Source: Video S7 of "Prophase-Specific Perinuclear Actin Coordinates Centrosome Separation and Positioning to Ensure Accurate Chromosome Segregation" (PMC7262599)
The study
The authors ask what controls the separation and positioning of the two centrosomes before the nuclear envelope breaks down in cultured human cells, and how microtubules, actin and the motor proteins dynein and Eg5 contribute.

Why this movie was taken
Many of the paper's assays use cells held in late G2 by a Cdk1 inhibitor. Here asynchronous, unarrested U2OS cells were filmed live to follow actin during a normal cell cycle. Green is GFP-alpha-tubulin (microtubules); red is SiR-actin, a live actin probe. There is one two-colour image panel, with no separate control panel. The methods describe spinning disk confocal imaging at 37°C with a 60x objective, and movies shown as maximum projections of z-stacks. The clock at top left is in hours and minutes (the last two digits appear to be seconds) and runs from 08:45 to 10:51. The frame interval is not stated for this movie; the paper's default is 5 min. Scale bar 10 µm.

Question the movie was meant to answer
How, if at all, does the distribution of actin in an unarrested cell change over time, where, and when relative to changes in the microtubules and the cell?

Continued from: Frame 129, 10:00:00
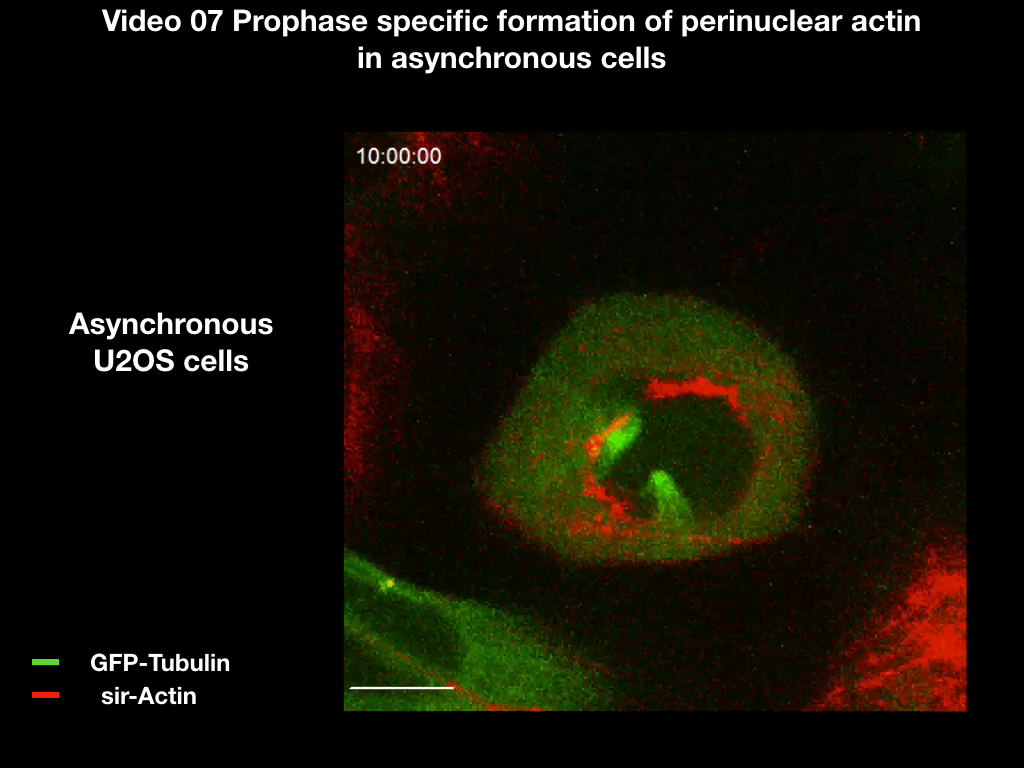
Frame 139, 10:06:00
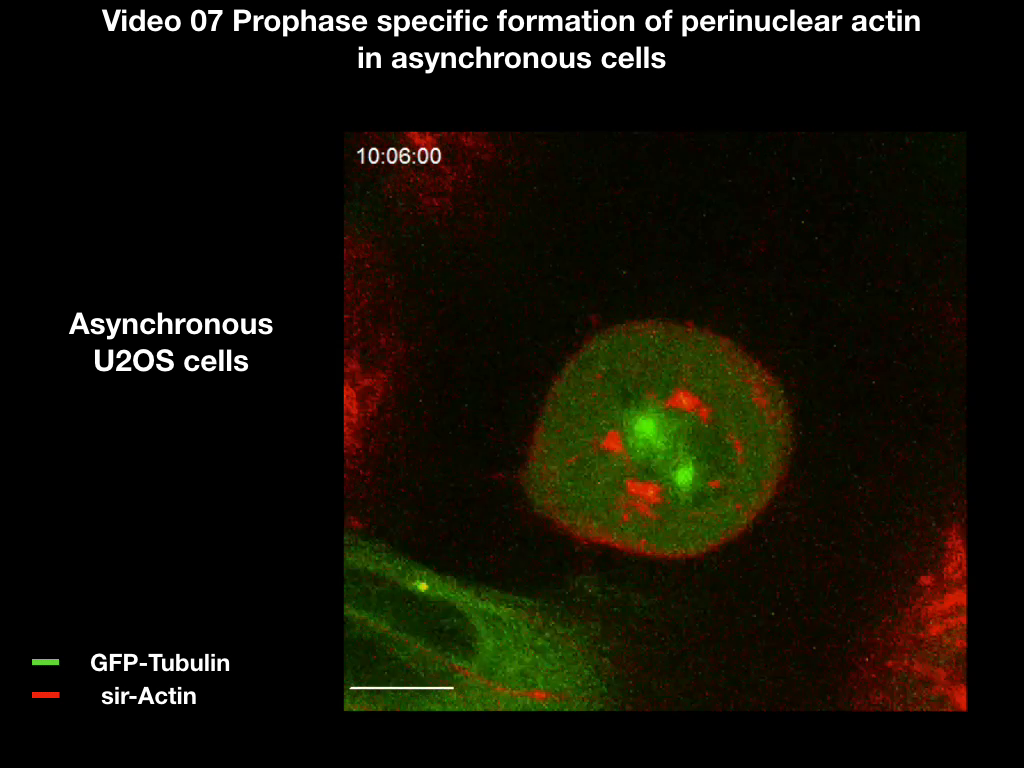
The central cell's nuclear envelope has opened between 10:00 and 10:03, taking it from prophase into prometaphase. GFP-tubulin floods the formerly dark nucleus to cytoplasmic level by 10:03, as expected once soluble tubulin is no longer excluded. Both centrosomes move inward, to only about 4 µm apart at 10:03, and their one-sided fans become rounder, denser asters about 6 µm apart by 10:06, probably beginning a spindle as microtubules reach the chromosomes. Breakdown thus came with the centrosomes still close together, and the spindle must probably finish separating them.

Actin changes after this opening. At 10:03 its thick pieces still border the nuclear region; by 10:06 the upper band has shortened from about 9 to 4 µm, and the rest is separate clumps and thin remnants that have drawn in around the asters. In other U2OS cells the perinuclear actin network stays on envelope remnants and is contracted inward by myosin II within minutes of breakdown, pulling the chromosomes together (PMC6634967). That makes contraction the likeliest cause here, though depolymerisation could contribute. Meanwhile the cell rounds sharply as its last pointed corner pulls in after 10:03, and its actin cortex becomes a more continuous rim, so cortical actin strengthens as perinuclear actin breaks up.

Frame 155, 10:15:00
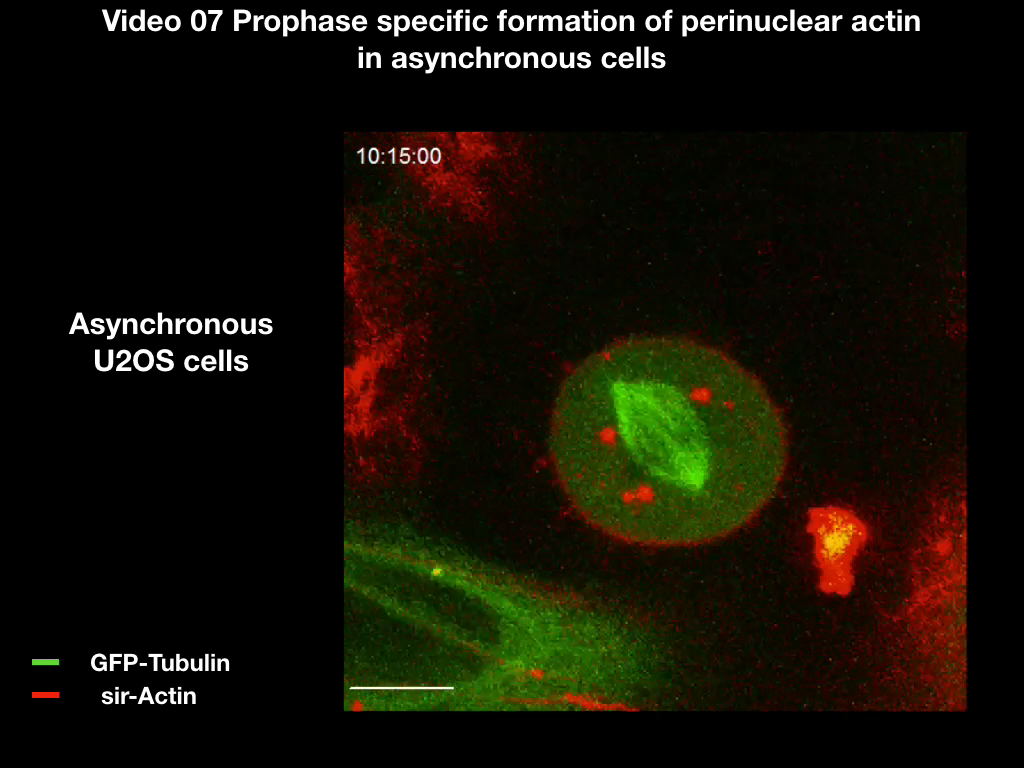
The central cell finishes separating its centrosomes only now, after envelope breakdown, by building a bipolar spindle. At 10:09 the asters are about 7 µm apart, and dense microtubules bridge them. By 10:12 the spindle is nearly 12 µm from tip to tip, with curved bundles joining its poles, and by 10:15 about 13 µm and tapered. This fast phase fits Eg5 sliding overlapping antiparallel microtubules apart, with kinetochore fibres forming as microtubules capture chromosomes. The chromosomes are unlabelled, so alignment cannot be judged, and some of the lengthening could be a tilted spindle levelling. Pole spacing rarely grows after breakdown in other asynchronous U2OS cells (PMC13258745), so this cell is probably a late separator.

The former perinuclear actin continues to collapse: the thin far-side remnants are gone by about 10:09, and the thick pieces shrink, from about 15 µm² of bright actin at 10:09 to 9 µm² at 10:15, into a few rounded clumps 1–2 µm across outside the spindle. Contraction into aggregates and disassembly probably both contribute. These clumps do not track the separating poles, so they are probably not pushing them apart. Cortical actin persists as a nearly continuous rim while the cell rounds further, giving the spindle a stiff boundary.

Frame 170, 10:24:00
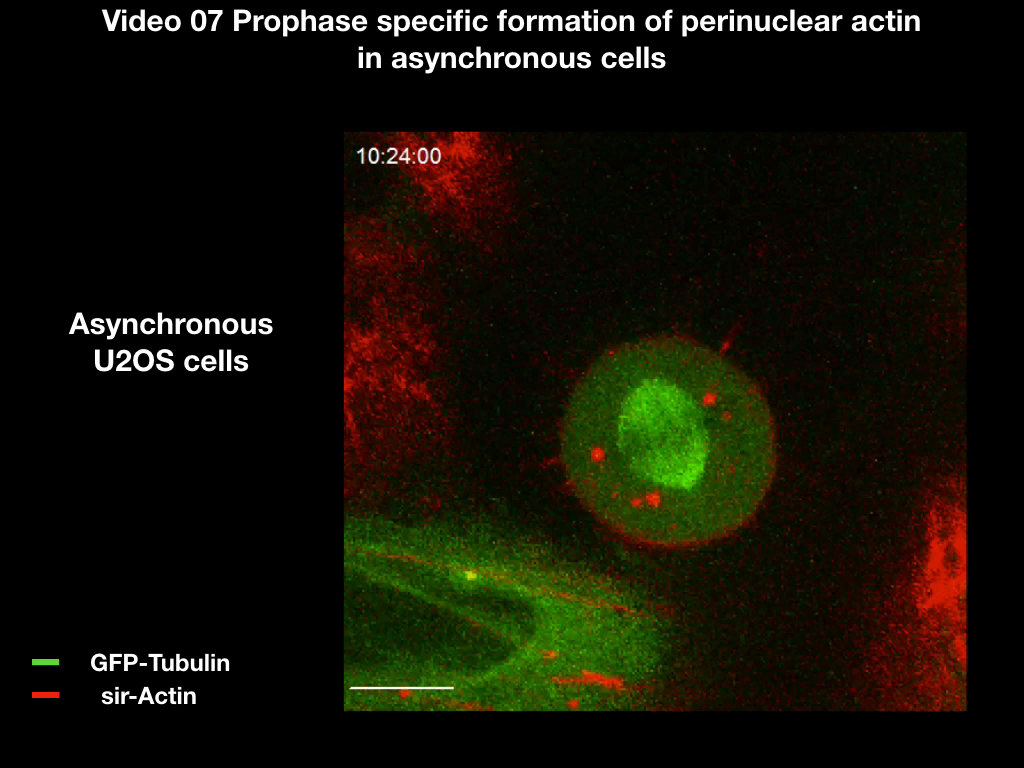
The central cell now holds a compact bipolar spindle in prometaphase or metaphase, with no sign of anaphase. Its fast elongation has ended: projected pole-to-pole length falls from about 13 to 11.5 µm by 10:18 and 11 µm by 10:24, while the spindle broadens slightly, from about 6.5 to 7.5 µm, and its pointed poles blunt. Inward pull from kinetochore fibres balancing Eg5's outward sliding could shorten it, but the axis also turns, so tilt out of the image plane is an equally good explanation. Dark gaps among the bundles at 10:18 may be chromosomes excluding tubulin.

The leftover actin clumps persist outside the spindle but keep shrinking, from about 9 to 5 µm² of bright actin in total, until most are 1–1.5 µm wide. No new perinuclear-like structure forms. They are therefore probably compacting or slowly disassembling remnants, although fading of the probe could add to the loss. The cell becomes almost circular, about 21 µm across, within a thin actin cortex. Fine actin strands outside it are probably retraction fibres still tethering it to the substrate.

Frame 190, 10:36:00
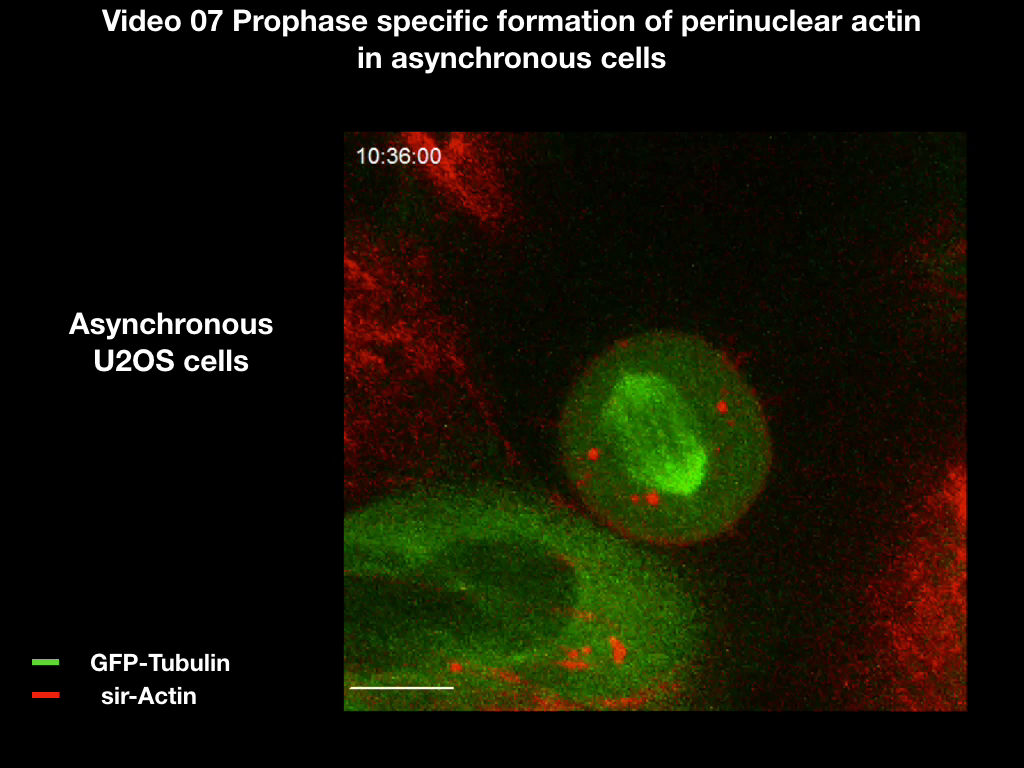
The central cell keeps its bipolar spindle for most of this interval, probably in metaphase, and may be entering anaphase at the end. Through 10:33 curved microtubule bundles join poles about 10–11 µm apart, with dark gaps that may be unlabelled chromosomes. By 10:36 the spindle is roughly 13 µm long and dimmer in the middle than toward the poles. Outward sliding in early anaphase could do this, but a levelling tilt could too, and no cleavage furrow or separate chromosome masses are visible. The actin clumps persist outside the spindle and shrink slightly, suggesting slow turnover. Cortical actin stays thin and even, with no equatorial enrichment yet.

The interphase-like lower-left neighbour loosens the stress fibre crossing its nucleus: the fibre is continuous until 10:30, then breaks up by 10:36 as a tubulin-free nuclear lobe bulges beyond it. The fibre probably constrained the nucleus, though nuclear rotation could contribute. No perinuclear actin shell forms there, consistent with a link to prophase.

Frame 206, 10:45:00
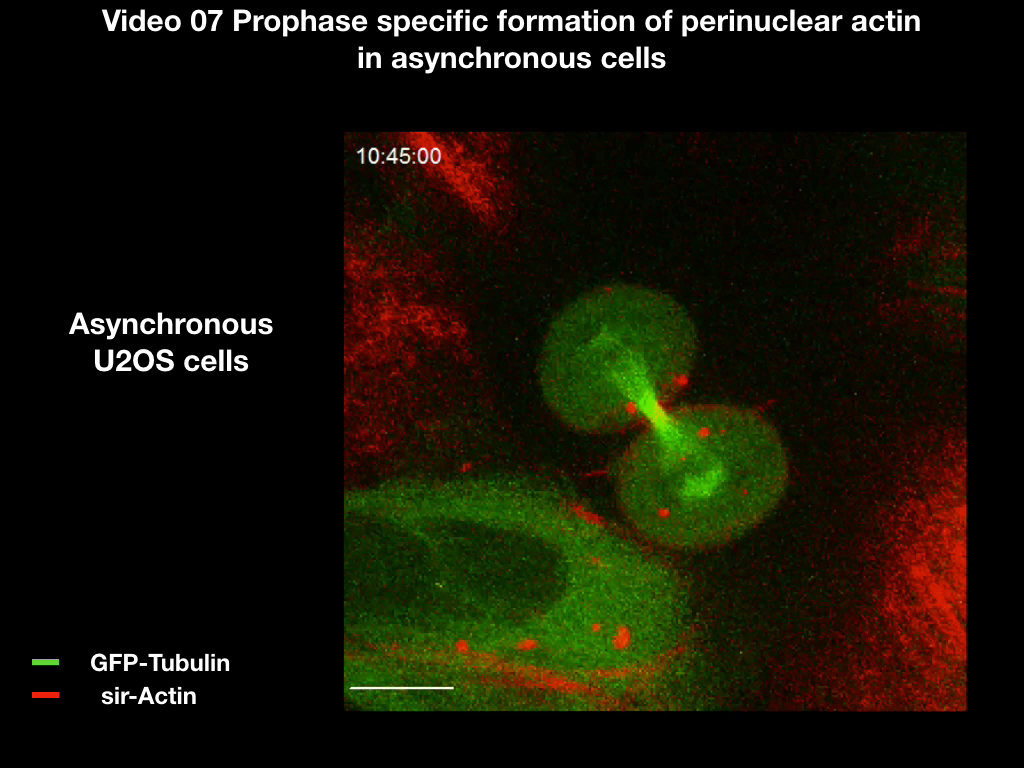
The central cell goes through anaphase and cytokinesis within nine minutes, which supports early anaphase at 10:36 over a levelling tilt. Its poles are about 15 µm apart by 10:39 and reach 17 µm by 10:42, then hold that distance to 10:45 while the furrow closes. The elongation fits antiparallel sliding in the midzone plus cortical pulling by dynein. The cortex indents first on the side away from the lower-left neighbour at 10:39, then furrows on both sides. The neck narrows to about 5–6 µm by 10:42 and 2 µm by 10:45, gathering the midzone microtubules into one dense bundle. RhoA-driven actomyosin probably powers this; SiR-actin overlaps the bundle at the neck, but no broad bright ring is resolved.

The old actin clumps persist: two lie beside the furrow, perhaps carried by cortical flow, and others stay in the lower daughter. No actin shell forms in either daughter, so no perinuclear arrangement accompanies this stage.

In the lower-left neighbour, a thin tubulin strand still crosses the nucleus, probably in the fold left where the stress fibre had indented it, and fades by 10:45 as the nucleus smooths out.

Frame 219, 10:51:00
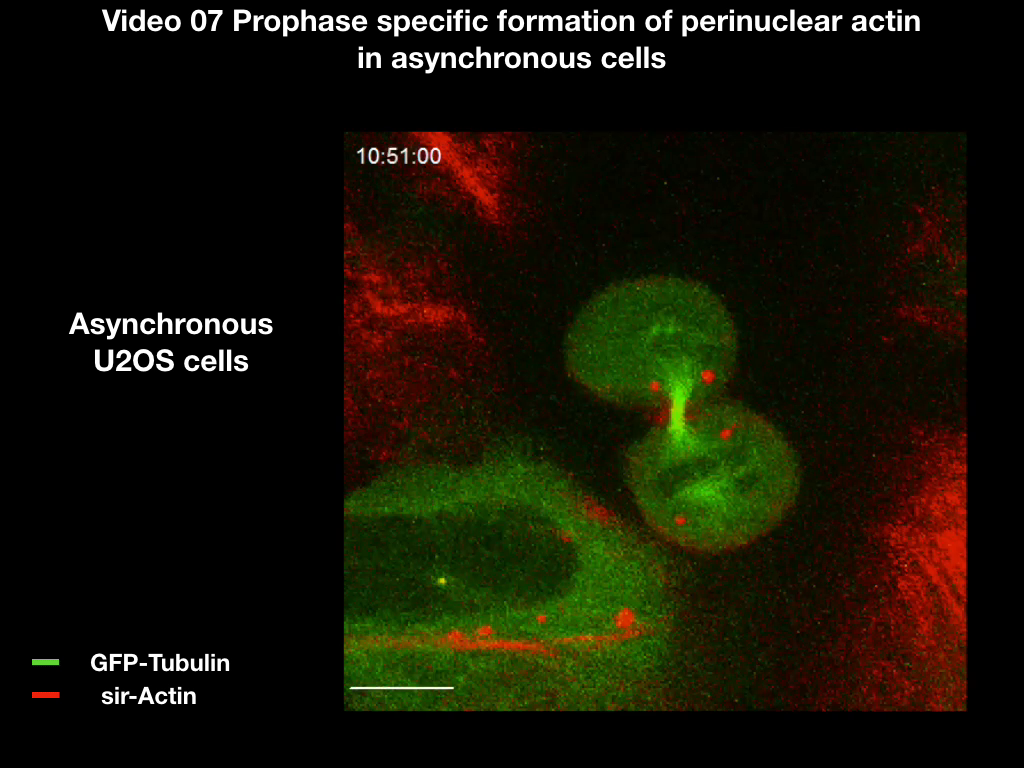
The central cell is finishing cytokinesis and its daughters are leaving mitosis, still joined by a microtubule bridge. The midzone bundle, about 7 µm long, stays dense and swings from oblique to nearly in line with the cells' short gap as the upper daughter shifts. Polar microtubules thin, and by 10:51 a dark band lies between bridge and pole in the lower daughter, with a fainter one in the upper. These probably mark chromatin or reforming nuclei excluding tubulin. Faint SiR-actin flanks the bundle at the neck, fitting a constricted furrow; abscission is not seen.

The larger old actin clumps are inherited, two by the upper daughter and two by the lower, and none spreads around the dark zones. No perinuclear actin shell has re-formed in either daughter by the end, though this rests on one dividing cell and a few minutes after furrowing.

In the lower-left neighbour, a tubulin focus over the nucleus brightens and overlaps actin, probably its centrosome; its basal fibres gather into one thicker bundle, with no perinuclear shell.

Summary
Microtubules position the centrosomes and build the spindle, while actin anchors, shapes and finally divides the cell. From 08:45 the central cell was spread on stress fibres around a tubulin-free nucleus. Its basal fibres merged into one bundle, longest at 09:24–09:27, then shortened; between 09:36 and 09:51 it loosened its anchorage and brightened two centrosomes, indicating prophase. Actin bordered more of the nucleus from 09:48 and nearly enclosed it at 09:54, though it was patchy and changed within minutes. The envelope opened between 10:00 and 10:03, when tubulin entered the nucleus; the perinuclear actin then drew inward and fragmented, leaving clumps by 10:15 as the cell rounded within a thin actin cortex. The asters were about 7 µm apart at 09:48, only 4–5 µm around breakdown, and about 7 µm again at 10:09; the spindle was then about 13 µm long by 10:15, probably through Eg5 sliding. Elongation at 10:36 was followed by furrowing from 10:39, and by 10:51 two daughters remained joined by a microtubule bridge. The lower-left neighbour stayed interphase-like and remodelled its stress fibres without forming an actin shell.

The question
Actin shifted from peripheral stress fibres to a discontinuous, nearly enclosing arrangement around the closed nucleus. This accompanied aster growth in prophase (09:48–10:00, clearest at 09:54), then collapsed after envelope breakdown (10:03–10:15) as cortical actin became a continuous rim. No comparable shell appeared in later mitosis or in the daughters by 10:51. The movie answers timing and place fairly clearly, but only partly overall. The on-screen title calls this prophase-specific formation; the frames support that timing in one dividing cell. However, actin also bordered a similar share of the nucleus at 08:54, as straight bundles and short segments, and part of its facing side at 09:33. Coverage alone is therefore not specific to prophase; what sets it apart is thick actin hugging the nucleus as the stress fibres vanish. Possible collapsed stress fibres leave new assembly unproven here, and no perturbation tests its function. Other work in U2OS cells describes an actomyosin network that gathers on the nuclear envelope in prophase and contracts after breakdown (PMC6634967), which matches this sequence.

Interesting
1. The prophase centrosome pair turned by roughly 60° twice and drew closer, and the poles separated only after breakdown. A tubulin patch at 09:45 suggests the pair may already have been about 11 µm apart before closing in. Poles rarely move apart after breakdown in other asynchronous U2OS cells (PMC13258745), so this cell may be unusual. Perinuclear actin confining or steering its centrosomes is a guess, and tilt could hide separation. Three-dimensional centrosome tracking with brief actin or dynein inhibition would test it.

2. The nucleus narrowed to a lens at 09:54 and was nearly round by 10:00, when the anchorage facing the retracting neighbour had released. Anchored actin may squeeze the prophase nucleus. Confidence is moderate, since rotation could mimic it; laser-cutting the fibres with a labelled envelope would test this.

3. Compact SiR-actin clumps shrank through mitosis yet entered both daughters. They may be remnants of perinuclear actin contraction, but similar puncta existed at 08:45, so some may be older structures or probe-filled vesicles. Persistence is fairly certain, origin is not; photoconvertible actin, LifeAct and a lysosome marker would distinguish these.

